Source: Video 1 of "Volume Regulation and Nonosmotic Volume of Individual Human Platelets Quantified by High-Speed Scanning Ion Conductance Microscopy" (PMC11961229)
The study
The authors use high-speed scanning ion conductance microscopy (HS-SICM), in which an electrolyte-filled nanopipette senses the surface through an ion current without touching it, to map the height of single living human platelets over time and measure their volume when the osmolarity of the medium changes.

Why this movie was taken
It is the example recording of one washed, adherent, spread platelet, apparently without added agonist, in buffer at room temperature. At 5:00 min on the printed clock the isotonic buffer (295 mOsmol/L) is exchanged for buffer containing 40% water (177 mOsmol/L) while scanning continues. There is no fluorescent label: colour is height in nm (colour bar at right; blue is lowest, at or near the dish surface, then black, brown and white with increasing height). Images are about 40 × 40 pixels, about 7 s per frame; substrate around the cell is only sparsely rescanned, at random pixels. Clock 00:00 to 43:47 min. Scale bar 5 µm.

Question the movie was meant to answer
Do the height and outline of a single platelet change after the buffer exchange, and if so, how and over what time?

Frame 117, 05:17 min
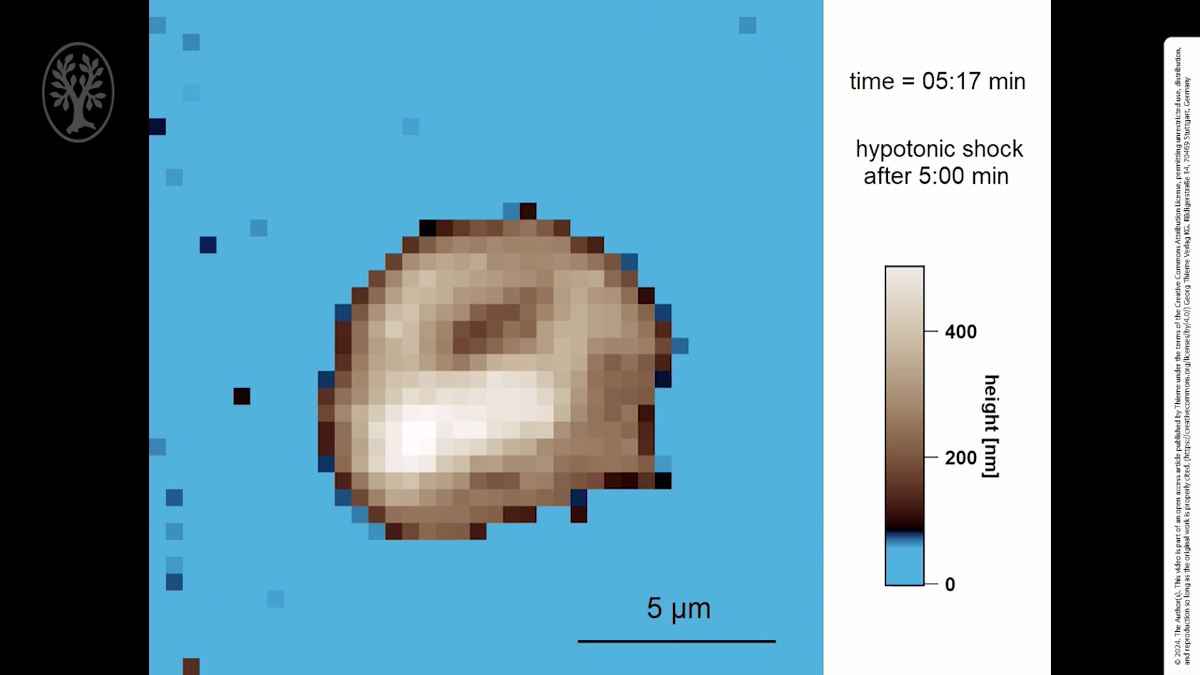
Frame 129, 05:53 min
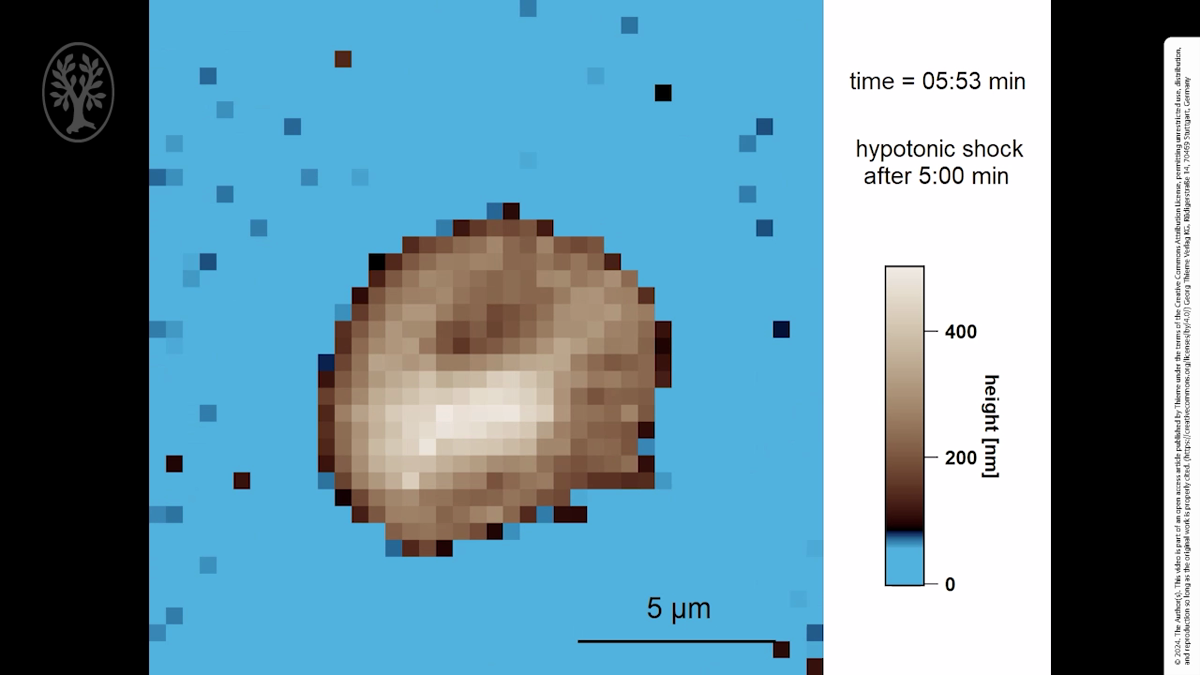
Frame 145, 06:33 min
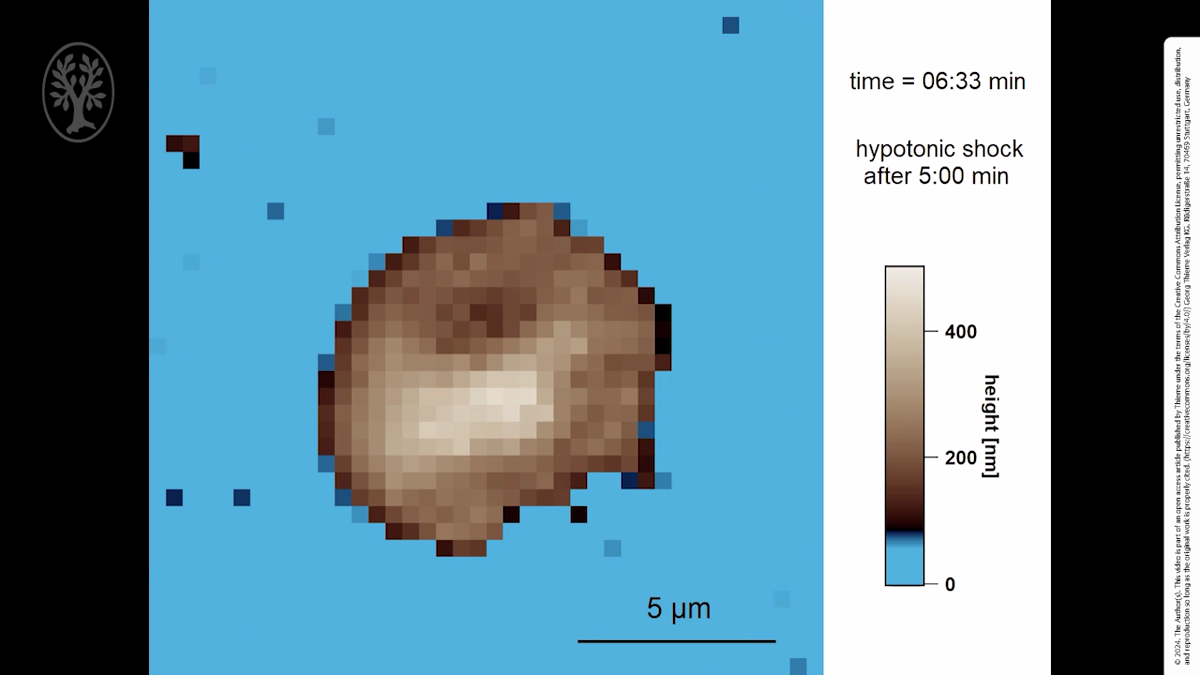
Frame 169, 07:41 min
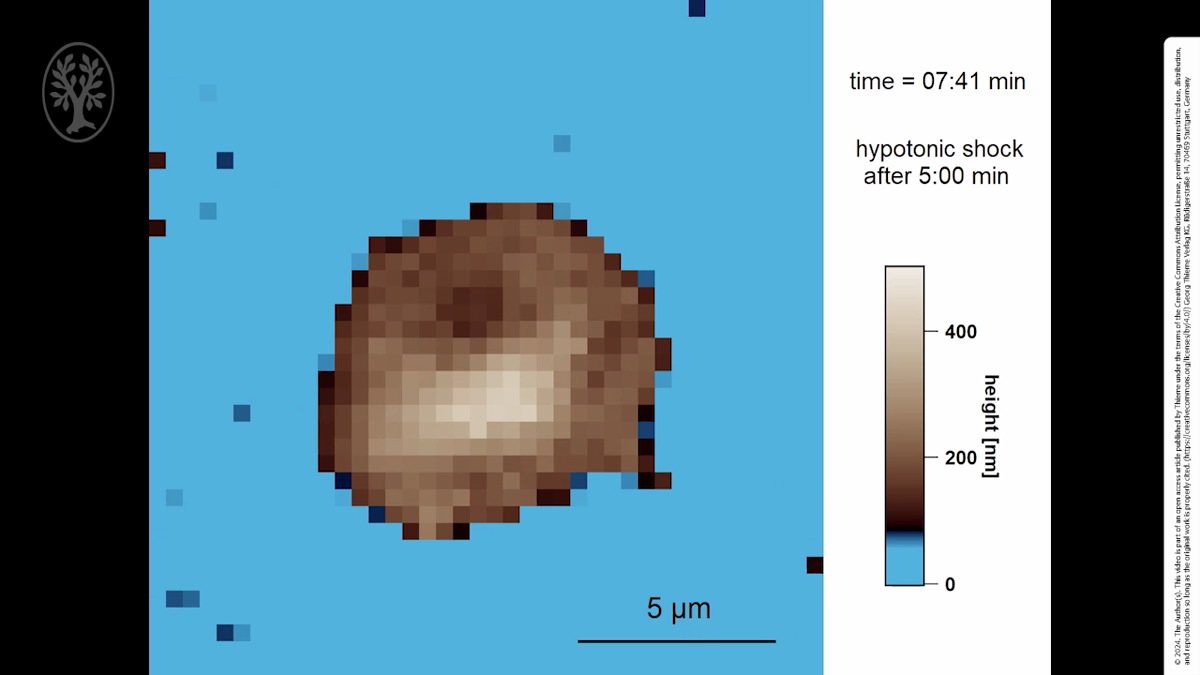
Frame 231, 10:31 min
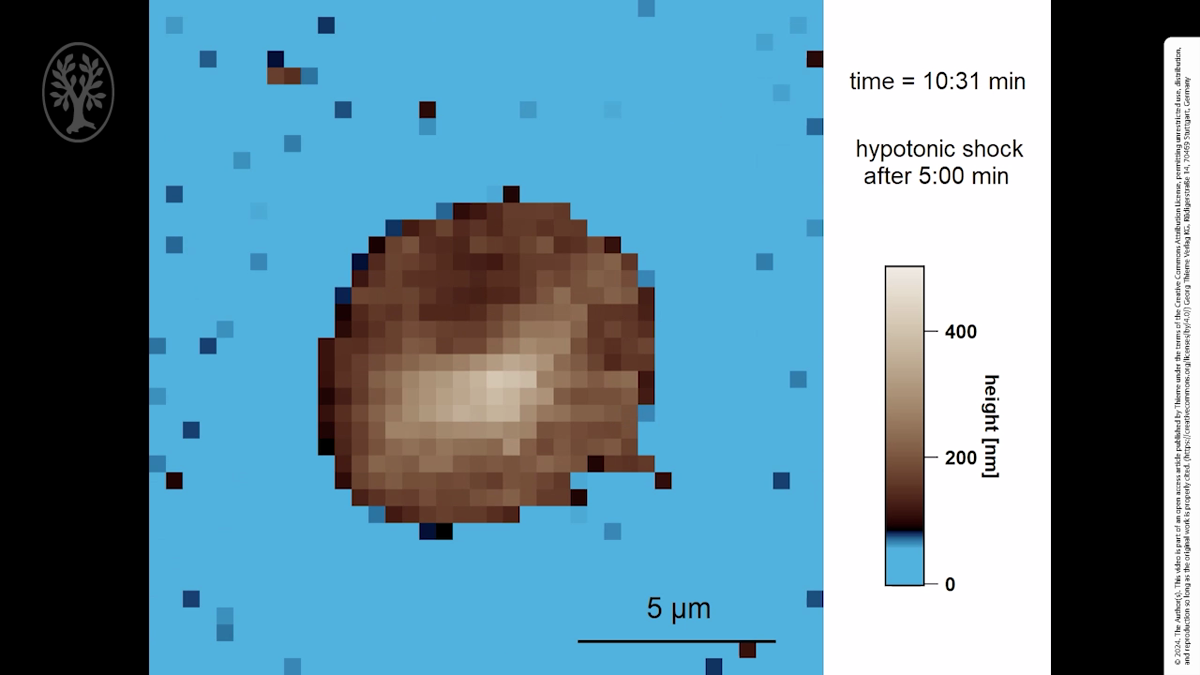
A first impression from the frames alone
Volume recovery has a fast phase of about a minute, then a slow phase that overshoots to a new plateau below baseline. Seen: earlier measurements give half the gain lost in about a minute, baseline near 10:31, then a slow fall to about 14% below baseline by 31:40 and a plateau. The late loss comes mostly from lamella thinning. Established: swollen vertebrate cells lose K+, Cl- and organic solutes. Inference: efflux may shut off late, or organic solutes may leave more slowly than ions, or the cortex may keep squeezing fluid out after ions balance. The fast phase may be quick because such a flat cell has much membrane per volume. A plateau below the start is unexplained by simple return to a set point, and slow height drift is not excluded.

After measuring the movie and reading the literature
Swollen platelet shrinks past its starting volume
In one recorded cell, a platelet swollen by diluted buffer lost the extra volume within about five minutes and then measured smaller and smaller for another 20 minutes or so, ending about 15% below its start, but no equally long control exists to show how much of that undershoot the dilution caused.

No control in the movies or the paper runs long enough to show what an unshocked platelet does over 40 minutes, and the claim rests on one cell. With that said first, the time course is real as displayed. Decoded to height, the cell rises from 11.5 fL to 1.51 times its volume at 5:17, loses half the gain in about a minute, regains its start near 10 min, is 14% below at 31 min and ends at 0.85. Two exponentials, 1.2 and 12 min, fit far better than one, and by 38-44 min the fall has stopped.

The lamella claim fails. Body and lamella thin by similar amounts; the lamella gives 61% of core loss because it is 64% of core pixels.

The undershoot is less secure than the slow phase. Volume was already falling at 0.36 +/- 0.06 % per min before water was added. Removed as a straight line, this leaves a 4-5% undershoot near 30 min and 2% at the end; a slope of 0.49 removes it at 30 min. Yet five-minute windows elsewhere in the same record wander almost as much (SD 0.16, extremes -0.32 and +0.28 about the fit; -0.45 in the plateau), and the slow phase begins at 1.30 % per min, four times steeper. A decelerating tail set off by the shock is therefore the better, not the proven, reading.

Continued spreading is a poor cause: area was flat when slow loss was fastest and grew fastest when volume had stopped falling. A drift in zero height remains possible, because the loss is nearly uniform and heights below about 54 nm are clipped. Against it, area did not shrink as a 30 nm offset would require, and substrate outliers did not become rarer, though noise rose after the exchange.

The other two movies, at 80% water, do not repeat it (0 of 2): both cells stay near twice their volume.

The paper shows this cell for four minutes and states that volume became constant at about five. Its five plotted 40% cells look nearly flat from then, the lowest about 0.96; one cell each at 20% and 30% falls to about 0.95. Figs 3 and 4 do not reach the late phase. Later loss in this cell is neither plotted nor discussed.

Which solutes, channels or forces act is untested; cytochalasin D left five-minute recovery unchanged. Forty-minute isotonic recordings with unclipped heights, and return to isotonic buffer at the plateau, would decide.

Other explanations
1. Pre-existing decline in isotonic buffer, shock-independent, about 0.25. For: -0.36 %/min before the shock, which carried on linearly covers 9-14% by the end; imaging began soon after 10 min of spreading. Against: paper's 0% traces stay within about 4-5% over 15 min; 2 of 2 other movies slope upward before shock; the slow fall starts four times steeper. Continued spreading as its cause fails on timing: area was flat (-0.03 +/- 0.03 um2/min) at 10-16 min when slow loss was fastest, and grew fastest (+0.22) at 38-44 min when volume was no longer falling.
2. Height-offset or flattening drift, about 0.2. For: the slow loss is almost uniform, -33 +/- 18 nm, slope 0.94; heights below about 54 nm are clipped, so zero cannot be read. Against: first-order line flattening; a 30 nm offset would cut area 60.2->57.5 um2, but area did not fall; interior substrate pixels above 56 nm stayed 1.3-1.7% after the shock, and an exponential-tail extrapolation moves by under 10 nm (model-dependent). Noise rose after the shock (0.37->1.27%) and could hide part of an offset.
3. Loss of thin rim below threshold: rejected; fixed union mask gives 0.854 and 0.837.
4. Myosin/cortex squeezing, about 0.05: untested here; cytochalasin D did not change RVD to 5 min, which does not test a late phase.
5. Release of granules or vesicles (loss of non-osmotic volume), about 0.05: untested.

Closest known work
Nearest: PMC11961229 (source, opened): same cell and assay; RVD, and 1 plotted cell at each of 20, 30 and 40% water ending at about 0.95-0.96. What is left as new is only the late slow fall to 0.85 in one cell over the following 20-25 min. PMC9090331 (passages read): HeLa hypotonic shock gives fast change then adaptation over minutes, variable and often partial; spreading cells lose over 10% volume without dry-mass loss. Differs: nucleated cells, spreading without shock; timing in this movie does not fit spreading. PMC12400783 (passages read): Piezo1 activation in isotonic medium gives swelling then shrinkage below baseline via Ca-activated K channels. Same end state; differs: drug, glioblastoma, no dilution. PMC2809319 (passages read): kidney cells stabilise ABOVE control in hypotonic medium. PMC5500533 (passages read): unstimulated platelets typically finish spreading within 20 min. PMC11599563 (passages read): RVD about 30 min in cultured cells, volume taken to return to initial.

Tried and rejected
Single exponential; exponential plus free linear drift (AIC -3533 v -3835); threshold loss; lamella preference; continued spreading as cause, which I first favoured, rejected on timing; 30 nm offset weakened, not excluded. Searches for biphasic or undershooting RVD found no platelet example outside the source.

